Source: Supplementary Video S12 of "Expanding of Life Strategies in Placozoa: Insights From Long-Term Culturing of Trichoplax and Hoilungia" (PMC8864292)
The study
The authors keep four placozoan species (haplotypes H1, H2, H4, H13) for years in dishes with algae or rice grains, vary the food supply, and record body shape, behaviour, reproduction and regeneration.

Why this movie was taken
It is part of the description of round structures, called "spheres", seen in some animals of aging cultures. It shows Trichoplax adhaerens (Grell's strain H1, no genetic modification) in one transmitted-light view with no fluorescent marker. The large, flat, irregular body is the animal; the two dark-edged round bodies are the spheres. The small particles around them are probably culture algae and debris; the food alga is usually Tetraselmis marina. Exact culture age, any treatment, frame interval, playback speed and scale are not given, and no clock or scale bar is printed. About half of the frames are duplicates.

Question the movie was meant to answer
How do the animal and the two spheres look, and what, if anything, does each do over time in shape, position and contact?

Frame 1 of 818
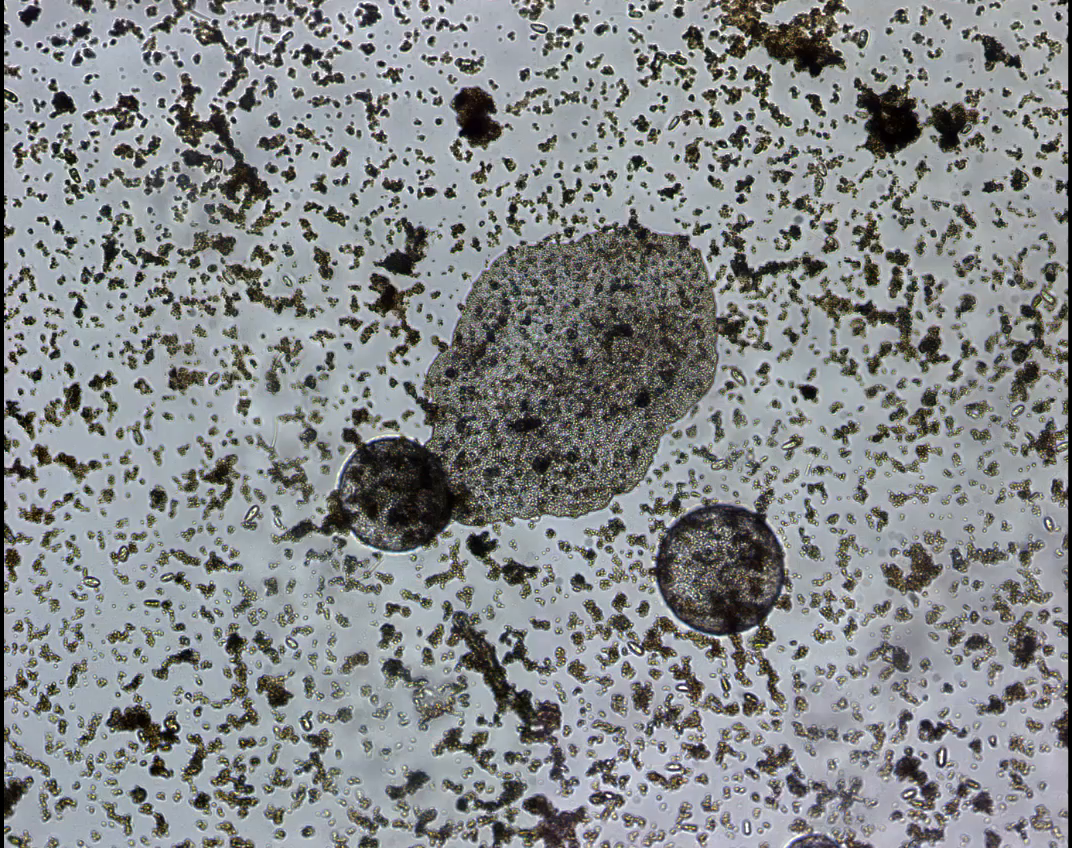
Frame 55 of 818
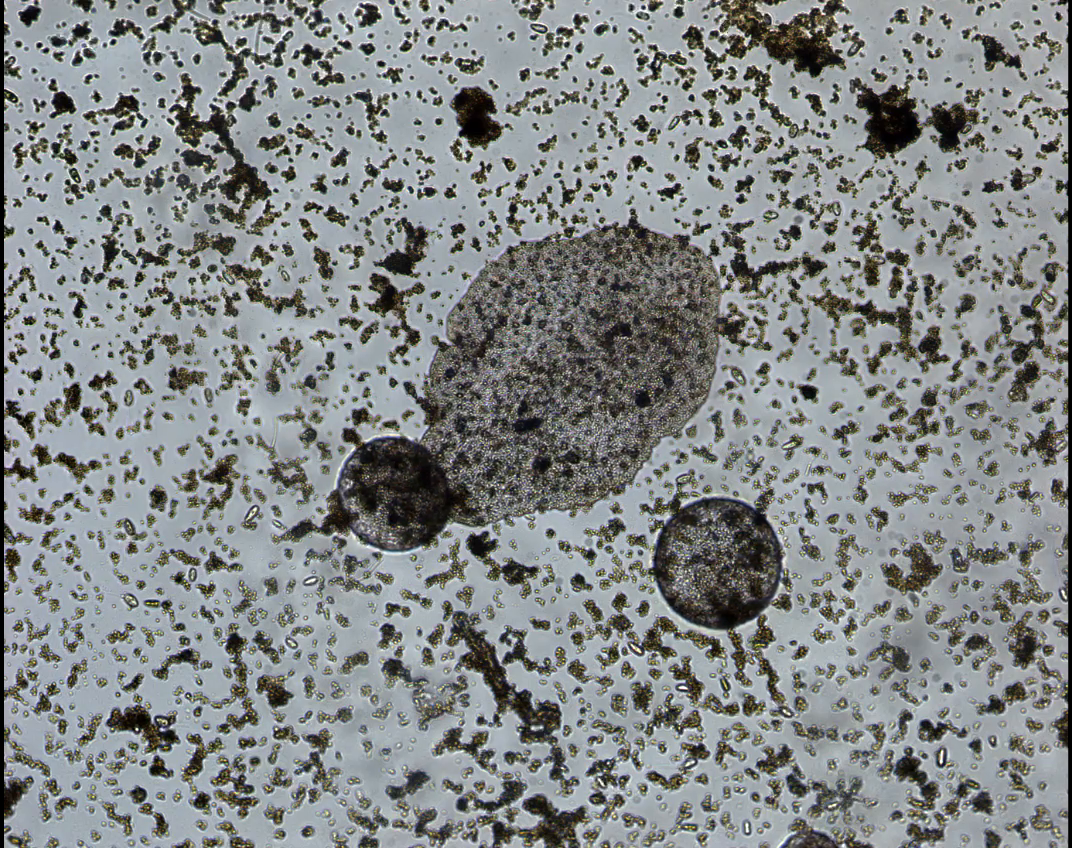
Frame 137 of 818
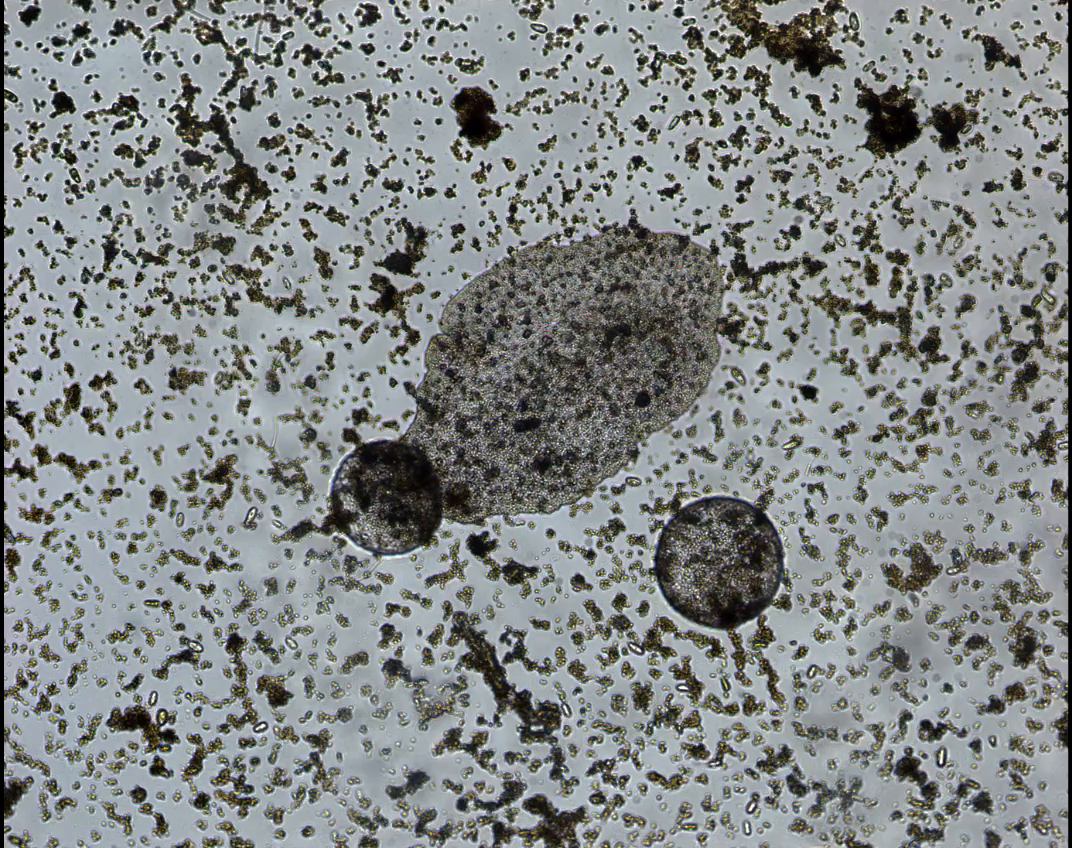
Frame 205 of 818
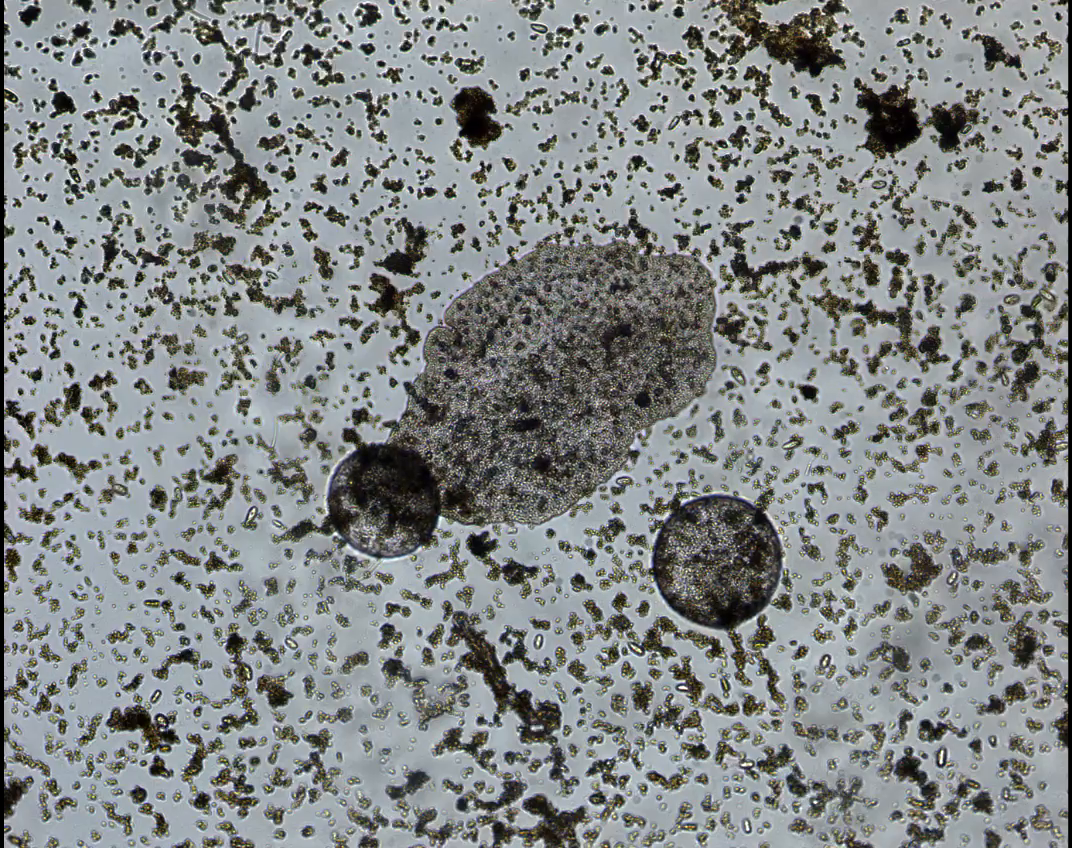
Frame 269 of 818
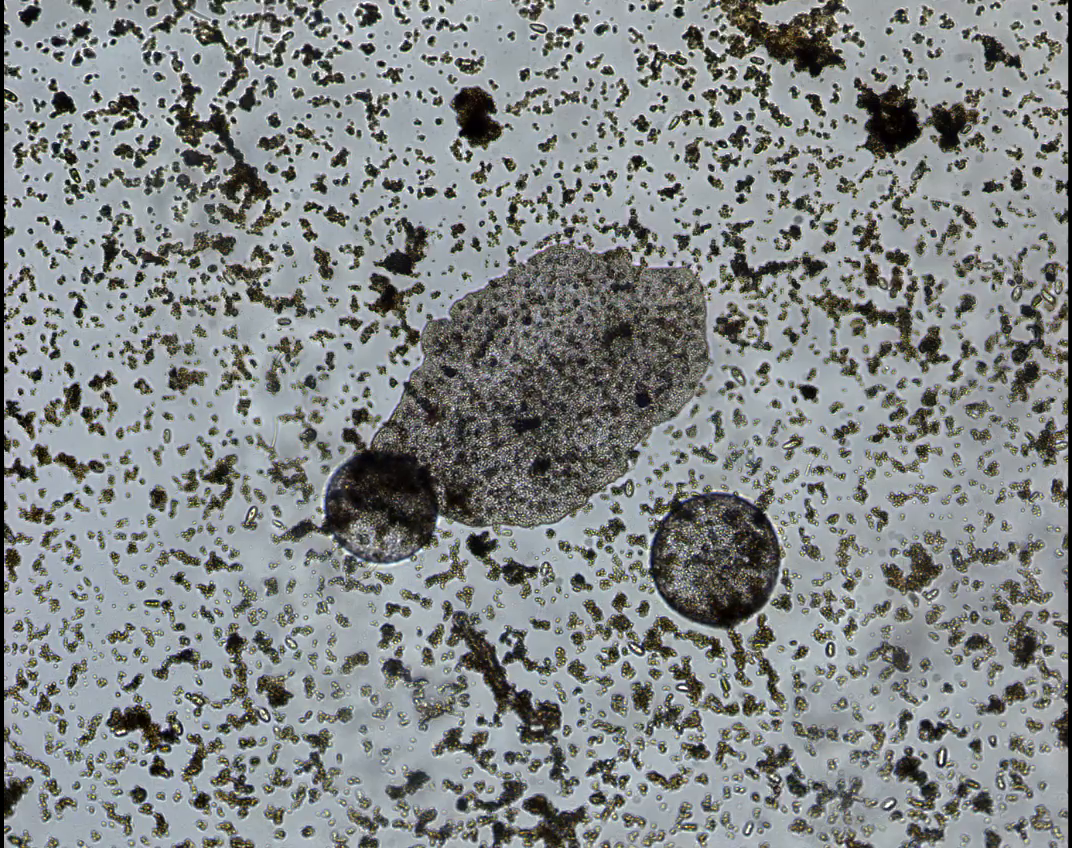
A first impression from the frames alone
The animal's narrow end stays on the moving sphere throughout every reshaping. Seen: the sphere ends nearly half its diameter from its start, yet the animal's tapered end stays against it. This holds through tissue-flow reversal (about 421), mid-body narrowing and far-end advance (about 505), and the pear-shaped bulge (723-817). The contact point shifts with the sphere, and the near end never visibly withdraws. Established: placozoans change outline freely and have no fixed front. Inference: such persistence is easier to explain by adhesion or a flexible tissue bridge than by chance touching, but a slow animal that simply never left would look the same.

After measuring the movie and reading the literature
An animal keeps touching its drifting shed sphere
In one movie a flat placozoan appears in contact with a round body that the authors call isolated in all 409 images checked, while that body moves almost half its own width, but the tissue at the contact changes, so the touching does not show whether the two are joined.

What would settle the question, focus through the junction or a gentle pull, cannot be done on this file. So contact is seen, and its cause is untested.

The first reader said that the animal's narrow end stays on the moving sphere through every reshaping, and leaned towards adhesion or a tissue bridge.

The contact is real in projection, in 409 of 409 sampled images of one animal and one sphere. The field is still to 0.1 px and the periodic frame jumps carry no motion where checked. The touching sphere travels 51 px, 0.46 of its diameter; the free one about 20 px. A broad stretch of animal border, 80-126 degrees of the rim, lies against the sphere. No bright fluid gap appears there, whereas the same test finds the 42-73 px gap to the free sphere.

The contact is not a fixed join. A brown patch inside the animal starts 4-11 px from the rim and ends 38-42 px from it; it moves about 20 px the sphere's way while the sphere moves 51. A second mark is tracked back to within the sphere's outline, appears at the rim around frames 270-330 and ends 15 px away. So tissue is uncovered, added or stretched at the junction; the marks cannot say which. Tissue beside the sphere shares its net leftward direction, which favours coupling. Its step-to-step velocity is uncorrelated at zero lag (r -0.01, P 0.42), which does not, though y components alone correlate at 0.24-0.56 and longer lags reach 0.56. With 34 slow steps the test is weak, and a slack neck could fail it.

The paper's words weigh against a bridge: the caption of this movie is 'with two isolated hollow spheres'. Supplementary Figure S4, 'Separation of spheres', appears to show this very animal turned about 180 degrees: dark bar, round dot, streak and paired patch recur. There both spheres touch it. The match is by eye and the order of recordings is unknown. If correct, the sphere that is free in the movie touched the animal at another time.

In four of four other movies with spheres (Videos 8-11) at least one stays on the animal, but those seem still attached. No movie repeats this case.

Best reading (inference, about 55%): a separated sphere overlaps the edge of a slow animal that never leaves. A soft bridge (25%) or slippery adhesion (15%) is not excluded. The nearest paper opened is the source itself, which pictures such contact and says detached swarmers can stay with the mother; only the measured persistence and tissue change are left as new.

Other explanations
1. Residual tissue bridge or stretching neck, about 25%. For: never parts in 409 of 409 images; shared net direction; late taper; attached spheres and necks exist in Fig. S7 and Video 9. Against: caption 'isolated'; no zero-lag vector coupling near the contact. A lengthening neck would also move marks away from the rim, so it is not excluded.
2. Surface adhesion between separate bodies (mucus or algae), about 15%. For: debris clings to the sphere. Against: contact angle and contacting tissue shift, which speaks against a fixed spot but not a slippery bond.
3. Active following or pushing, about 5%. Correlations in the expected direction are weak, mostly away from the contact or at non-zero lag.
4. Imaging artefact (drift, splice) excluded for position; contact in depth cannot be judged in one transmitted-light plane.

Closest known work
PMC8864292 (source, opened): nearest. Same animal and spheres; shows contact in a still; says detached swarmers can stay under the mother and move together. Left as new: only the measured persistence of contact, and the change of tissue at it, for one isolated sphere.
PMC11751234 (long-term culture; opened by keyword): returned passages say nothing on spheres beside an animal.
PMC6475577 and PMC8635375: abstracts' openings only, not opened.
Thiemann and Ruthmann 1988-1991: known only through the source's discussion, so earlier description of this contact cannot be ruled out.

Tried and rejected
First circle fits locked on wrong positions; redone with a radius constraint and checked by overlay. Integer-pixel flow: near band y r 0.34, P 0.13; x r -0.17. Sub-pixel repeat gave no zero-lag vector coupling near the contact; the 130-200 px band gave r 0.31, P 0.06. Sphere rotation from texture not used: what is seen through the translucent sphere may be dish algae or animal tissue, and the free sphere's texture stayed nearly fixed in the dish frame as its outline moved. Centroid distance not used because the mask is clipped at the top early on.

